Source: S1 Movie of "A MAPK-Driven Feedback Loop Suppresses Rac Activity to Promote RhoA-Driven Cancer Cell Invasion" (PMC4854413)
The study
The authors build a Boolean (ON/OFF) model of signalling from the EGF receptor to the GTPases Rac1 and RhoA at the front of migrating cancer cells, and test its predictions in cultured cells by perturbing parts of the network.

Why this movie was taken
It is part of the tests of MEK1/2 inhibition in flat (2D) culture. H1299 human non-small cell lung cancer cells were grown to confluence, scratched with a pipette tip and filmed at the wound edge. Four panels: left, cells with empty vector (Vec); right, cells stably expressing mutant p53 (p53/273H); top, DMSO (vehicle); bottom, the MEK1/2 inhibitor AZD6244 (1 µM), added about 1 h before imaging. Transmitted light with a 20x phase objective; no fluorescent marker. The cell-free area is on the right of each panel at the start. One frame every 10 min; the printed clock runs from 0 to 990 min. No scale bar is shown.

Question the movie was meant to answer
Do mutant p53 and MEK1/2 inhibition, alone or together, affect how cells move into the wound and the shape of their leading-edge protrusions?

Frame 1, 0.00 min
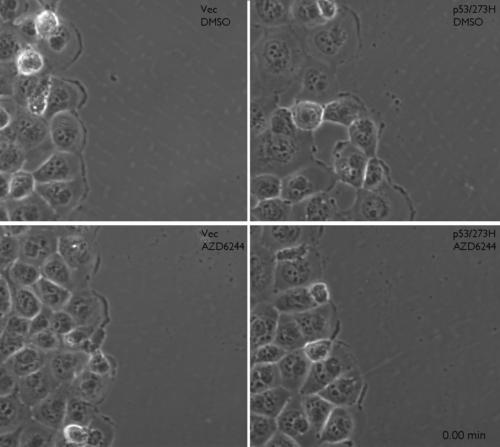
H1299 lung cancer cells form an epithelial-like sheet, and scratching it gives the cells at the edge free space to enter. Such cells normally advance by polarising: Rac1 drives branched actin polymerisation into a broad lamellipodium, integrin adhesions give it grip, and RhoA-driven contraction shapes the front and pulls in the rear. EGF receptor signalling feeds both GTPases, partly through the MEK1/2–ERK pathway that AZD6244 blocks. H1299 cells lack their own p53, so the R273H mutant acts without a wild-type copy; in other work it promotes integrin and EGF receptor recycling, which can strengthen this signalling. The movie asks whether either change alters advance or protrusion shape.

All four sheets have already begun responding to the wound. Their border cells extend thin, rounded lamellae toward the open space, and phase-dark rims suggest thickened or ruffling margins. Cells behind remain packed into polygons. The inhibited cells still carry these fronts, so about an hour of drug has not abolished protrusion. The vehicle-treated mutant sheet is looser, with a gap between cells, but one frame cannot separate a mutant effect from uneven scratching or density. A few bright, rounded cells may be dividing, dying or poorly attached.

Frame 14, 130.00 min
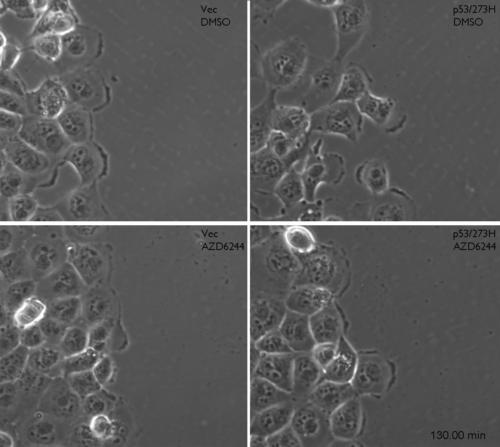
The two vehicle-treated sheets are loosening as they advance, while both inhibited sheets stay cohesive. In the vector sheet, a border cell pulls its rear away from its neighbours and opens a gap, and a cell behind pushes a ruffled lamella into it, so free space triggers protrusion inside the sheet too. The vehicle-treated mutant sheet goes further: its gap opens to the wound, one cell detaches completely by about 90 min, and others stretch into a tapered chain led by a small lamella.

With AZD6244, cells still protrude and move forward; one mutant cell advances beyond its neighbours behind a broad lamella yet keeps contact. Rac1-driven protrusion therefore probably persists, while MEK–ERK signalling may be needed to loosen junctions, as in other scattering epithelia. The mutant vehicle sheet began looser, so its breakup is not yet clear evidence for a p53 effect. A rounded cell within each inhibited sheet is probably in mitosis.

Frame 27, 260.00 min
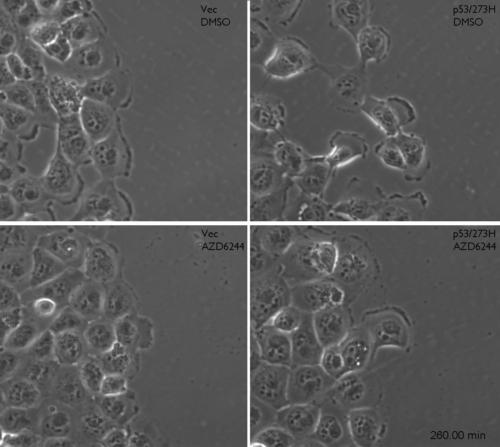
The mutant vehicle cells are breaking and remaking contacts rather than simply dispersing. A chain cell stretches a thin tail back toward the sheet and retracts it, freeing its rear, probably by RhoA-driven contraction and adhesion release. The chain then parts from the cell behind it, and its leader turns sideways until it meets the cell that had detached earlier. That cell had travelled little despite ruffling, so its isolation was temporary, and being free did not by itself give it persistent direction.

The vector vehicle sheet advances more evenly behind broad lamellae, although its internal gap persists. The inhibited vector front gains roughly similar ground without opening gaps, so MEK inhibition has spared protrusion and advance so far. The inhibited mutant leader fans out, turns and draws its rear into a concave arc while staying close to its follower.

The rounded cells in both inhibited sheets divided by about 160 min, confirming mitosis; the drug does not block this late step. The mutant daughters have respread by 260 min. In the vector sheet one daughter flattens while its sister is still a bright, rounded body about two hours after division, so readhesion can be slow and out of step.

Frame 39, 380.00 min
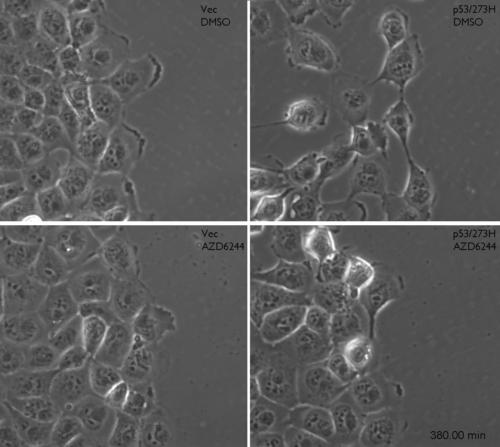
The mutant vehicle cells are pulling apart without fully letting go. The chain cell behind the leader reverses: its lamella faces the wound at 260 min, but by 290 min a broad front points back up, and by about 370 min it has rejoined the cell it had earlier parted from. The leader moves the opposite way, so the small cell between them, the one that had once detached, is stretched into a spindle and four cells hang together by narrow links. Neighbours are probably pulling against surviving junctions. Two more cells trail long tails, a sign that their fronts move faster than their rears release.

The vector vehicle sheet has closed its internal gap as cells spread into it, while a border cell pulls forward on a tapered rear behind a thick, ruffled margin. Inhibited vector cells keep advancing in contact.

The inhibited mutant edge breaks this pattern. Its leader slides along the sheet's edge, narrowing and drawing out a tail, and after about 340 min a broad front cell abruptly loses its lamella and contracts into a tall, phase-bright shape. A cell just behind rounds at the same time. Mitotic entry is possible; contact-triggered RhoA contraction as the leader arrives, or recoil under tension, would also fit. Drug therefore prevents neither strong contraction nor tail formation here.

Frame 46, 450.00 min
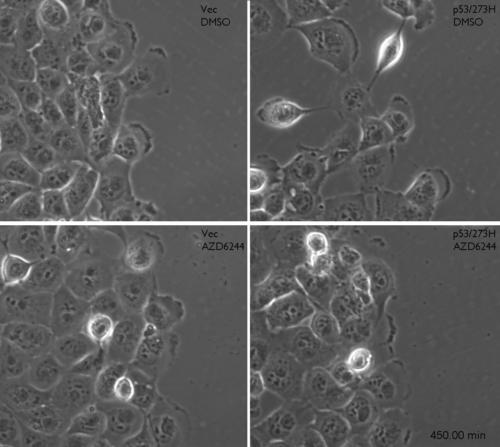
The mutant vehicle chain now breaks by detachment followed by rapid repolarisation. The spindle cell loses its upper neighbour by about 410 min, extends a small front and joins the adjacent cluster. Its tail leaves the lower cell around 440 min and retracts, while the lower cell carries a broad lamella into the wound. The upper neighbour, the cell that had climbed back, loses its ruffles after 410 min and narrows into a second, bright spindle tethered at both ends. Another cell releases its tail by 400 min, rounds, then reverses within about 20 min: its former front becomes the tail and a new lamella points away from the wound. It had neared a flat cell, so contact inhibition, with Rac1 and RhoA activity swapping ends, is plausible. Mutant cells are thus motile but poorly aligned.

The vector vehicle and both inhibited sheets advance modestly in contact. In the inhibited mutant, the contracted front cell beside the leader splits into two bodies by 400 min that then flatten, so mitotic rounding explains its collapse better than contact-triggered contraction. The cell behind it, which rounded alongside, elongates at 410 min, is two bodies by 420 min and then blebs, so two neighbours divide close together under AZD6244. In the inhibited vector sheet, a large cell draws slowly into a teardrop on a thin stalk and is a sphere by 450 min.

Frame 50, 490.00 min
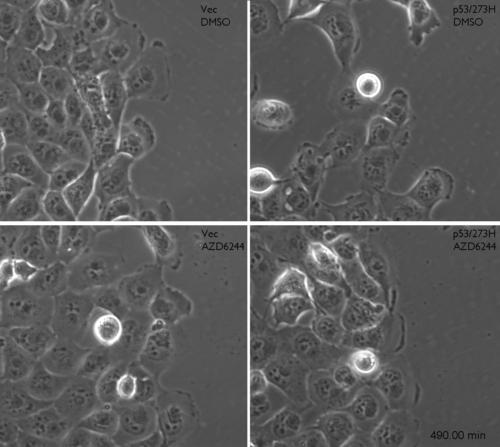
Mutant vehicle cells continue to swap attachments faster than they gain ground. The bright spindle cell loses its upper tether by about 470 min, shortens toward the flat cell that still holds its lower tail, and is a smooth sphere by 480 min. Stored tension probably drew it there; the rounding itself could be entry into mitosis, but no division is visible yet. The cell that had reversed withdraws its wound-facing tail between 460 and 470 min and begins to flatten, so that rear has now fully let go. A broad neighbour loses its lamella and tapers toward the flat cell.

Both inhibited fronts still creep forward in contact behind thin lamellae. In the inhibited vector sheet, one rounded cell splits in two by about 470 min, again showing that division proceeds with AZD6244, while another is still rounded. In the inhibited mutant, cells behind the edge draw in to concave, phase-bright borders, suggesting contraction against neighbours that still hold on. The vector vehicle sheet advances only slightly.

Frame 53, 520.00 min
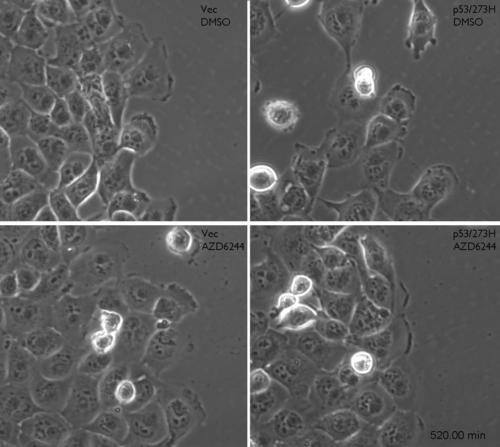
The movie catches several cells dividing or rounding, and migration is now secondary. The mutant vehicle sphere becomes two joined bodies by 500 min, so its rounding was mitotic, although stored tension may have helped draw it in. The nearby cell that had reversed does not settle: it contracts by 510 min into a bright body with a spiky outline, probably retraction fibres still gripping the substrate.

In the inhibited vector sheet, the large rounded cell elongates at 510 min and is two irregular, possibly blebbing bodies by 520 min. One border cell there loses its thin link to the neighbour behind, briefly keeps a lamella ahead, then rounds up alone. Cohesion with AZD6244 is therefore not absolute, though rounding before mitosis could explain this release.

In the inhibited mutant, a triangular cell with concave bright borders is replaced within 10 min by two round bodies. Division is likely, so some of that earlier contraction was probably incomplete mitotic rounding. Both inhibited fronts still creep forward behind thin lamellae.

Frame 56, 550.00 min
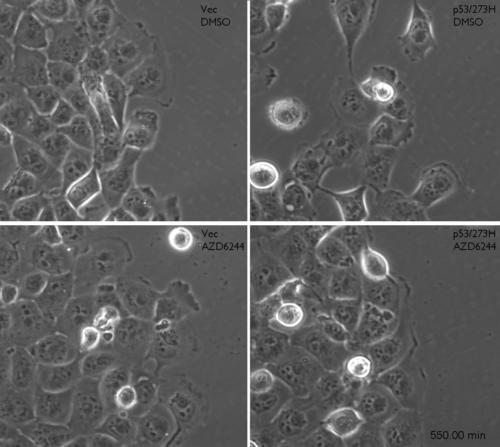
Recently divided cells are rebuilding their adhesions while other cells let go. In the mutant vehicle panel, one daughter flattens and pushes out a ruffled lamella by 540 min while its sister stays round, so protrusion restarts quickly after division, but not in step. Below, a cell linked to the sheet by a thin tether draws in to concave, phase-bright sides, probably by RhoA-driven contraction against surviving attachments.

The inhibited mutant daughters flatten into thin, elongated shapes by 540 min, supporting division, and the lens-shaped cell beside them rounds into a sphere. The elongated edge cell contracts to a bright teardrop between 530 and 550 min, yet neighbouring border cells keep advancing thin lamellae, so contraction and protrusion coexist under AZD6244.

In the inhibited vector sheet, the lone cell passes through an irregular, blebbing outline to a smooth sphere by 540 min; mitotic entry remains unproven. Of the paired bodies, one is lobed and may be failing or dying. The vector vehicle front barely moves.

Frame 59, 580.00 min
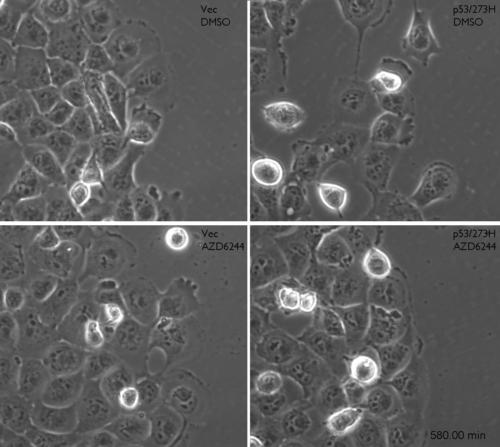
Mitosis explains much of the contraction in the inhibited mutant sheet. The sphere behind the edge elongates at 570 min and is two touching bodies by 580 min, so it divides under AZD6244. The teardrop edge cell and a lens-shaped cell deeper in each show a thin bar across the middle at 560 min, probably a metaphase plate. This corrects my reading of the teardrop as migratory contraction: it is more likely mitotic rounding held back by adhesions that have not released. Border cells around it keep their thin lamellae but gain little ground.

The vector vehicle sheet also divides: a diamond-shaped cell, never fully rounded, becomes two by 570 min, and one daughter is already flattening.

In the mutant vehicle panel, the triangular cell draws in its tethers and becomes a compact teardrop; given the others, this may be mitotic entry. The isolated round cell stretches into a spindle by 560 min, while sheet cells push ruffled lamellae into the gap behind it. The inhibited vector front barely moves.

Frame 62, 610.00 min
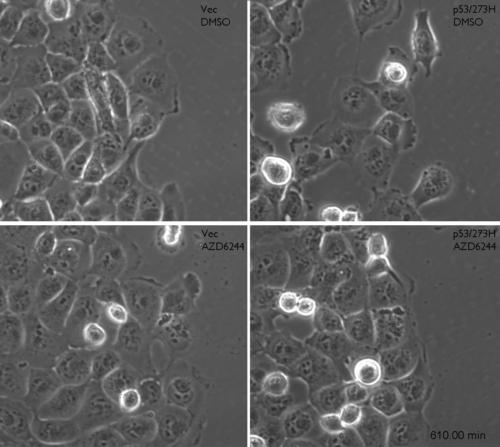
Mitosis now accounts for several of the contracted shapes, in both drug and vehicle. In the inhibited mutant sheet, the teardrop edge cell and the deeper lens-shaped cell each become two bodies by 590 min, about 30 min after their apparent metaphase plates. The edge cell's lower daughter is already tapering along the sheet border by 610 min, so it rebuilds adhesions quickly. The lone inhibited vector cell also splits by 590 min, settling the doubt about its mitotic entry. The paired bodies in that sheet become smooth ovals by 600 min, so my suggestion that one was failing or dying now looks less likely.

In the mutant vehicle panel, the tethered teardrop rounds and divides by 600 min; its tether withdrawal was therefore mitotic rather than migratory. The isolated spindle instead becomes a dimmer disc, probably flattening without choosing a front. Vector vehicle daughters flatten into the sheet while a border cell broadens its lamella. Migration stays modest, and MEK inhibition clearly still permits division of cells that had reached mitosis.

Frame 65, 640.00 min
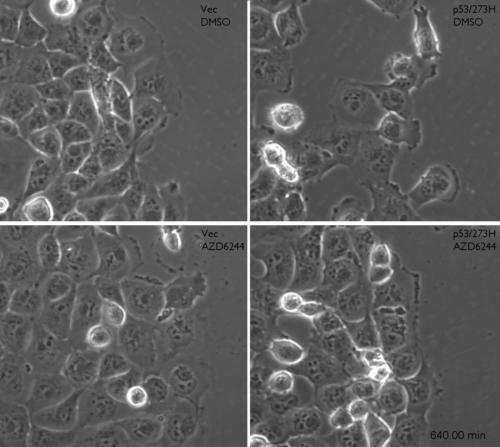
Division and respreading still drive most of the shape changes, but protrusion is picking up again at several edges. In the inhibited mutant sheet, the large sphere splits by 620 min. It is apparently the cell that has been round since about 390 min, which would mean a delay of almost four hours, although it swelled around 570 to 580 min and may have entered mitosis only late. Its daughters lose their smooth outlines by 640 min. The pair deeper in respreads out of step: one flattens along its neighbours while the other stays round. A third cell draws in to a bright-rimmed oval, possibly entering mitosis.

At this edge, the lower daughter's taper is gone by 620 min and both daughters stay compact. A border cell beside them then pushes a dark-rimmed lamella into the wound, so Rac1-type protrusion probably remains available with MEK blocked. In the inhibited vector panel, a daughter of the lone cell spreads a broad crescent lamella back toward the sheet, and a border cell keeps a ruffled front.

In the mutant vehicle panel, a bright cell that has been round since about 490 min divides by 640 min, so long rounding also occurs without the drug. In the chain, the round daughter flattens between 630 and 640 min against its spread sister, which faces the wound with a lamella, and the lowest wound-edge cell widens its front. The isolated disc stays compact, weakening my guess that it was flattening.

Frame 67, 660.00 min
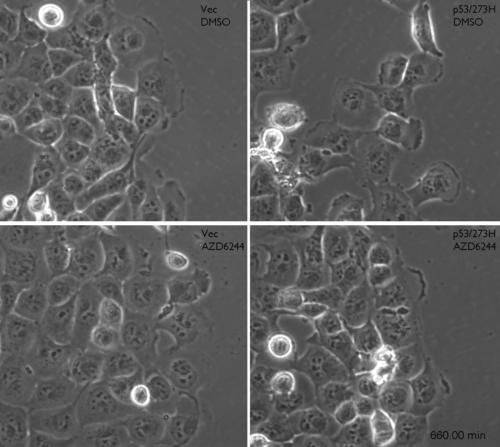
Daughter cells are re-entering the sheets, but some respread quietly and others through violent membrane activity. In the mutant vehicle panel, the joined pair turns lobed and irregular at 650 min. By 660 min one part has flattened into a granular, ruffling patch beside a bright sphere, consistent with blebbing before adhesions reform. Higher in the chain, the two sisters now lie flat and share a straight border, the outer one with a lamella toward the wound.

In the inhibited mutant sheet, the edge daughters dim in contact, while the pair behind becomes a bright, spiky mass; blebbing is likely, but death is possible. The bright-rimmed oval is now a sphere, supporting mitotic entry.

The inhibited vector daughter outside its sheet crawls away from its sister and toward the border cells. Its body advances into the crescent lamella it had spread, drawing out the waist between the sisters at 650 min into a thin thread at 660 min. The thread is probably the last cytokinetic bridge rather than an ordinary tail, so newly divided cells can still polarise and pull apart with MEK blocked. A vector vehicle cell probably divides by 660 min.

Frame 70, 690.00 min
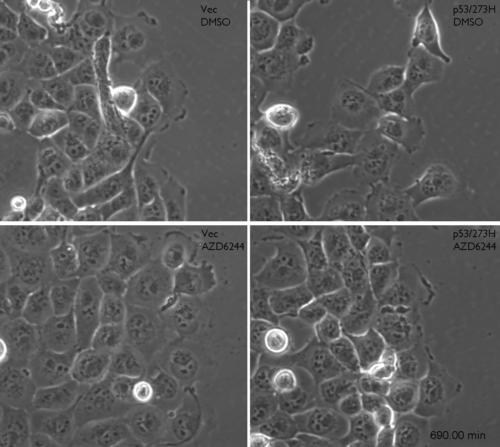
With MEK blocked, a daughter cell can rebuild a protrusive front and a contact within about 100 min of division. The separate inhibited vector daughter loses the thread to its sister by 670 min, about 80 min after they divided, so the bridge has probably been cut. It flattens, and by 690 min carries a curved, dark-rimmed lamella while abutting the ruffled border cell below, so the sheet regains by division and crawling a link that its parent had given up.

In the inhibited mutant sheet, the spiky mass subsides into two flatter bodies, so post-mitotic blebbing now looks likelier than death. A lens-shaped cell deeper in the sheet becomes two bodies by 670 min, and the edge daughters flatten into the sheet. Thin border lamellae ruffle with little net advance.

In the mutant vehicle panel, the bright sphere flattens by 690 min, and the spindle at the chain's tip broadens, reaching the cell behind while keeping a tail. In vector vehicle, a wedged triangular cell rounds, probably entering mitosis, while another bright sphere elongates and becomes lobed, consistent with division and blebbing, though death is possible.

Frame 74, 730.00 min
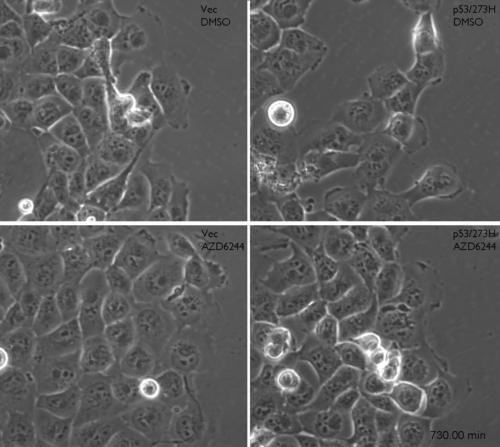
Cells in both wild-type-null backgrounds, with and without drug, are completing mitosis, and the fastest shape changes again come from division. In the inhibited mutant sheet, a sphere elongates at 700 min, is two bodies by 710 min and has irregular, probably blebbing outlines by 720 min. Nearer the edge, a concave-sided cell rounds into a dome by 700 min and appears to split by 730 min, though its neighbours' bright borders crowd the view. A second sphere stays round throughout, so mitotic delay or poor attachment is possible. Thin border lamellae ruffle with little net gain.

The wedged vector vehicle cell splits by 720 min, confirming its mitotic entry; a gap opens beside it by 730 min, perhaps as contacts shift.

In the mutant vehicle panel, the chain-tip cell withdraws its tail and narrows between bright concave sides by 730 min, suggesting contraction against remaining attachments. A sheet-edge cell spreads a broad lamella into free space, and an oval cell becomes a smooth sphere, probably entering mitosis. Inhibited vector cells remain cohesive and creep forward.

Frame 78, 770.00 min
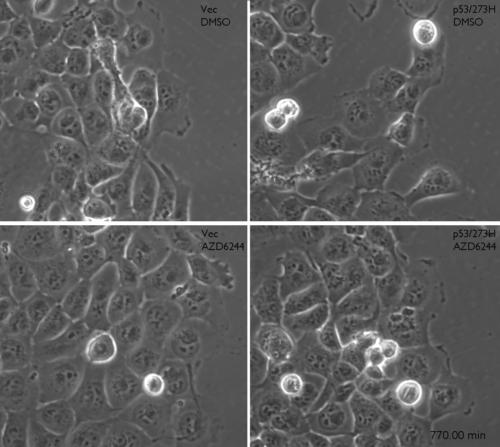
Cells are rounding against surviving attachments before mitosis, with or without MEK inhibition. In the mutant vehicle panel, the chain-tip cell becomes a lens by 740 min and a sphere by 770 min, so the narrowing I read as migratory contraction was probably mitotic entry. The smooth sphere behind it divides by 760 min, settling its identity.

In the inhibited mutant sheet, a concave-edged cell near the front draws into a teardrop by 750 min and a sphere by 760 min, with bar-like internal contrast that may be condensed chromosomes. The border cells keep thin lamellae and move slowly forward, by about a quarter of a cell width. Deeper in, the blebbing pair flattens into a granular area where I cannot resolve two daughters, so overlap or failed cytokinesis is possible. The neighbouring sphere remains round.

An inhibited vector cell also rounds within its intact sheet, so cells can still undertake this rounding many hours into treatment. Vector vehicle daughters lose their irregular outlines and one lengthens beside the border cell, probably respreading.

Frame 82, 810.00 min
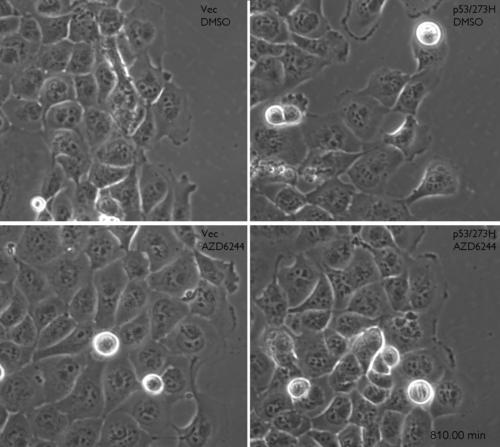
Two mutant cells, one with MEK blocked and one in vehicle, now appear held at metaphase, the stage when chromosomes wait for complete spindle attachment. The inhibited cell near the edge has kept its bar-like contrast from about 760 to 810 min, strengthening the chromosome reading. The vehicle chain-tip sphere shows a similar bar from 780 min. Neither has divided, so the pause cannot be assigned to AZD6244.

The large inhibited vector cell completes a slower rounding, shrinking from a broad oval to a compact sphere by 810 min while its neighbours close around it, so the sheet stays cohesive. Below it, a border cell develops an enlarging, smooth, clear dome, possibly a bleb or vacuole.

One mutant vehicle daughter flattens and gains a dark, scalloped margin by 810 min while its sister stays round; above them, a sheet cell advances into the gap behind a ruffled lamella. Vector vehicle cells flatten back into their sheet, as do some inhibited mutant cells behind the edge. The inhibited vector front still moves forward as a sheet, while the inhibited mutant front gains little.

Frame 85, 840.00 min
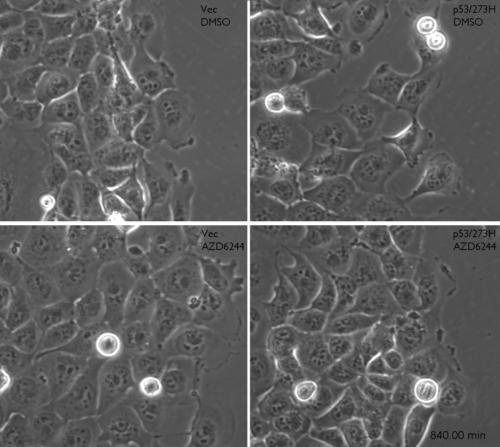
The mutant vehicle cell at the chain tip leaves metaphase: it is still a single sphere at 830 min and two touching bodies at 840 min, about an hour after its bar appeared. That supports the plate reading. Its counterpart under AZD6244 still holds a sphere with bar-like contrast after about 80 min, so its mitosis is slower, but one cell per condition cannot implicate the drug. The large inhibited vector sphere also remains undivided.

In the mutant vehicle sheet, one daughter becomes a granular, spread patch by 820 min while its sister stays round, so respreading is again out of step. A chain cell narrows from a broad front into a star shape with a bright concave side, probably contracting against remaining contacts; mitotic entry is possible.

The clear dome at the inhibited vector edge fades by 830 min, so it was transient, favouring a bleb or short-lived vacuole. Inhibited mutant cells behind the edge lose their bright borders and flatten together. Their ruffling border meanwhile moves forward by about a quarter of a cell width in 30 min, faster than before, so mitosis inside the sheet does not hold back its front.

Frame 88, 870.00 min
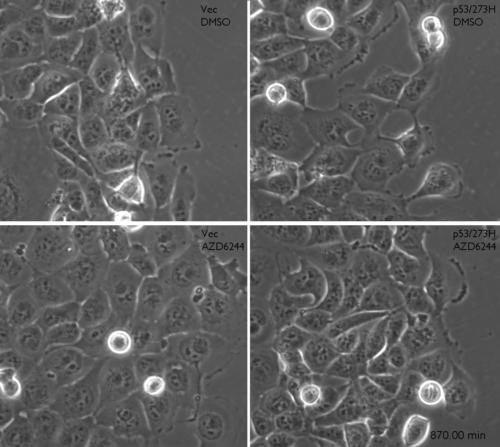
Metaphase outlasts half an hour more in the inhibited mutant sheet: the sphere near the edge still carries its bar-like plate at 870 min, about 110 min after it appeared. A spindle checkpoint still waiting for attachment is plausible, but one cell cannot implicate AZD6244. The cell beside it loses its elongated form and draws into a bright-rimmed body, probably entering mitosis. The large inhibited vector sphere stays undivided, while a rounded cell at the margin of view becomes two-lobed, consistent with division.

In the mutant vehicle panel, a cell behind the edge contracts to an angular body by 850 min and is nearly spherical by 870 min. The chain-tip daughters remain bright and touching. Beside them, a sheet cell sweeps a broad, scalloped lamella into the gap, whereas the lowest wound-edge cell narrows its front. The star-shaped cell has not rounded, which favours contraction against its contacts over mitosis.

A small vector vehicle sphere collapses into a granular patch by 850 min; this may be respreading or death.

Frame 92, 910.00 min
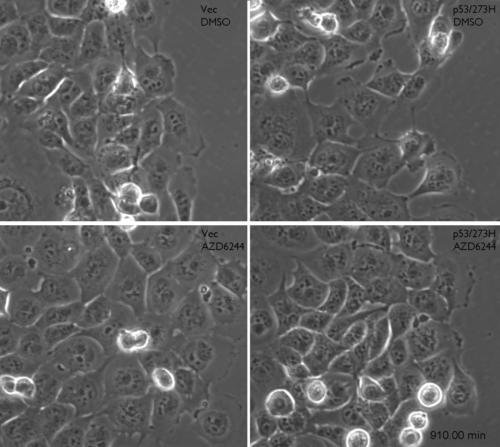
The large inhibited vector sphere finally exits mitosis: it is intact at 880 min, irregular and elongated at 890 min and a blebbing pair by 900 min, so its long rounding ended in division rather than permanent arrest. Cortical contractility thus remains strong with MEK blocked. Its smaller neighbour elongates but has not split.

In the inhibited mutant sheet, the bright-rimmed cell rounds by 900 min and is two bodies by 910 min, overtaking the adjacent sphere, which is still undivided after about 150 min. That sphere's bar is no longer clear from about 890 min, so its plate may have rotated or dispersed. The contrast between neighbours in the same drug favours a cell-specific delay. Two more cells round nearby.

In the mutant vehicle panel, a rear sphere divides by 900 min, and the chain-tip daughters bleb, then begin spreading. The lowest edge cell, narrow at 870 min, fans out again toward its contracted star-shaped neighbour, so its narrowing was transient. An angular vector vehicle cell probably divides too.

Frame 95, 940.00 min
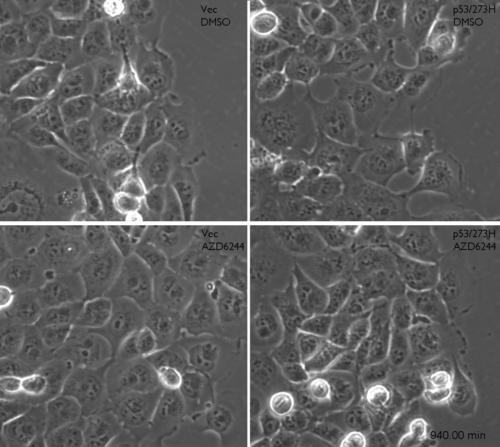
The long-delayed mitosis in the inhibited mutant sheet ends in division: the sphere near the edge is intact at 920 min and two touching bodies by 930 min, about 170 min after its bar appeared. Its delay was therefore reversible, consistent with a checkpoint eventually satisfied. Behind it, a large rounded cell shrinks and shows a sharp diagonal bar by 930 to 940 min, probably a metaphase plate, while a concave-edged cell becomes a sphere by 930 min.

The slow inhibited vector pair stops blebbing and flattens by 940 min into two cells sharing a straight border, so daughters can rebuild adhesion and contact within about 40 min with MEK blocked. Its small neighbour has now stayed rounded for about ten hours without dividing, far longer than the mitoses around it, so it is more likely poorly attached or arrested than in an ordinary division.

Mutant vehicle daughters behind the edge also flatten into their sheet, while another cell there rounds up. The star-shaped cell stays drawn in against its tethers without rounding, further favouring contraction. A vector vehicle sphere probably divides by 930 min. The inhibited vector front keeps creeping forward, while the other three fronts gain little.

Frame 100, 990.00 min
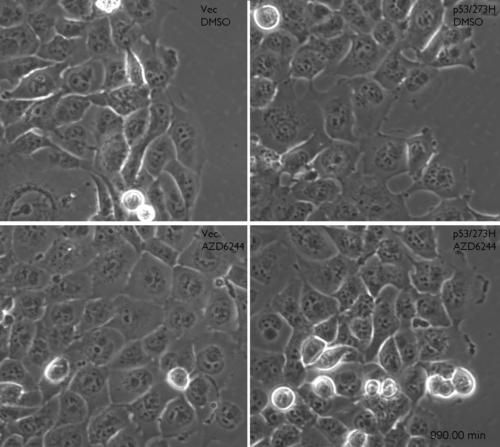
The mutant vehicle sheet ends the movie by resealing itself: cells spread into several internal gaps, which shrink or close, and a contracted edge cell flattens behind a spiky front. The star-shaped cell loses its thin upward tether but still does not round. The scattering in this sheet was therefore partly reversible.

In the inhibited mutant sheet, a broad border cell withdraws its lamella, becomes a teardrop by 960 min and is a sphere by 990 min; given its neighbours, mitotic entry is likely. A sphere behind it divides by 990 min, while the one with the diagonal bar has not. One body of an inhibited vector pair detaches and stays rounded as its partner flattens.

In vector vehicle, the granular patch dwindles to fragments, favouring death over respreading, and a neighbouring flat cell borders the cleared space.

Inhibited sheets stayed more cohesive throughout while still protruding, suggesting that MEK helps loosen contacts rather than being required for protrusion. With single fields, unequal starting looseness and frequent mitosis, a mutant p53 effect remains unproven.

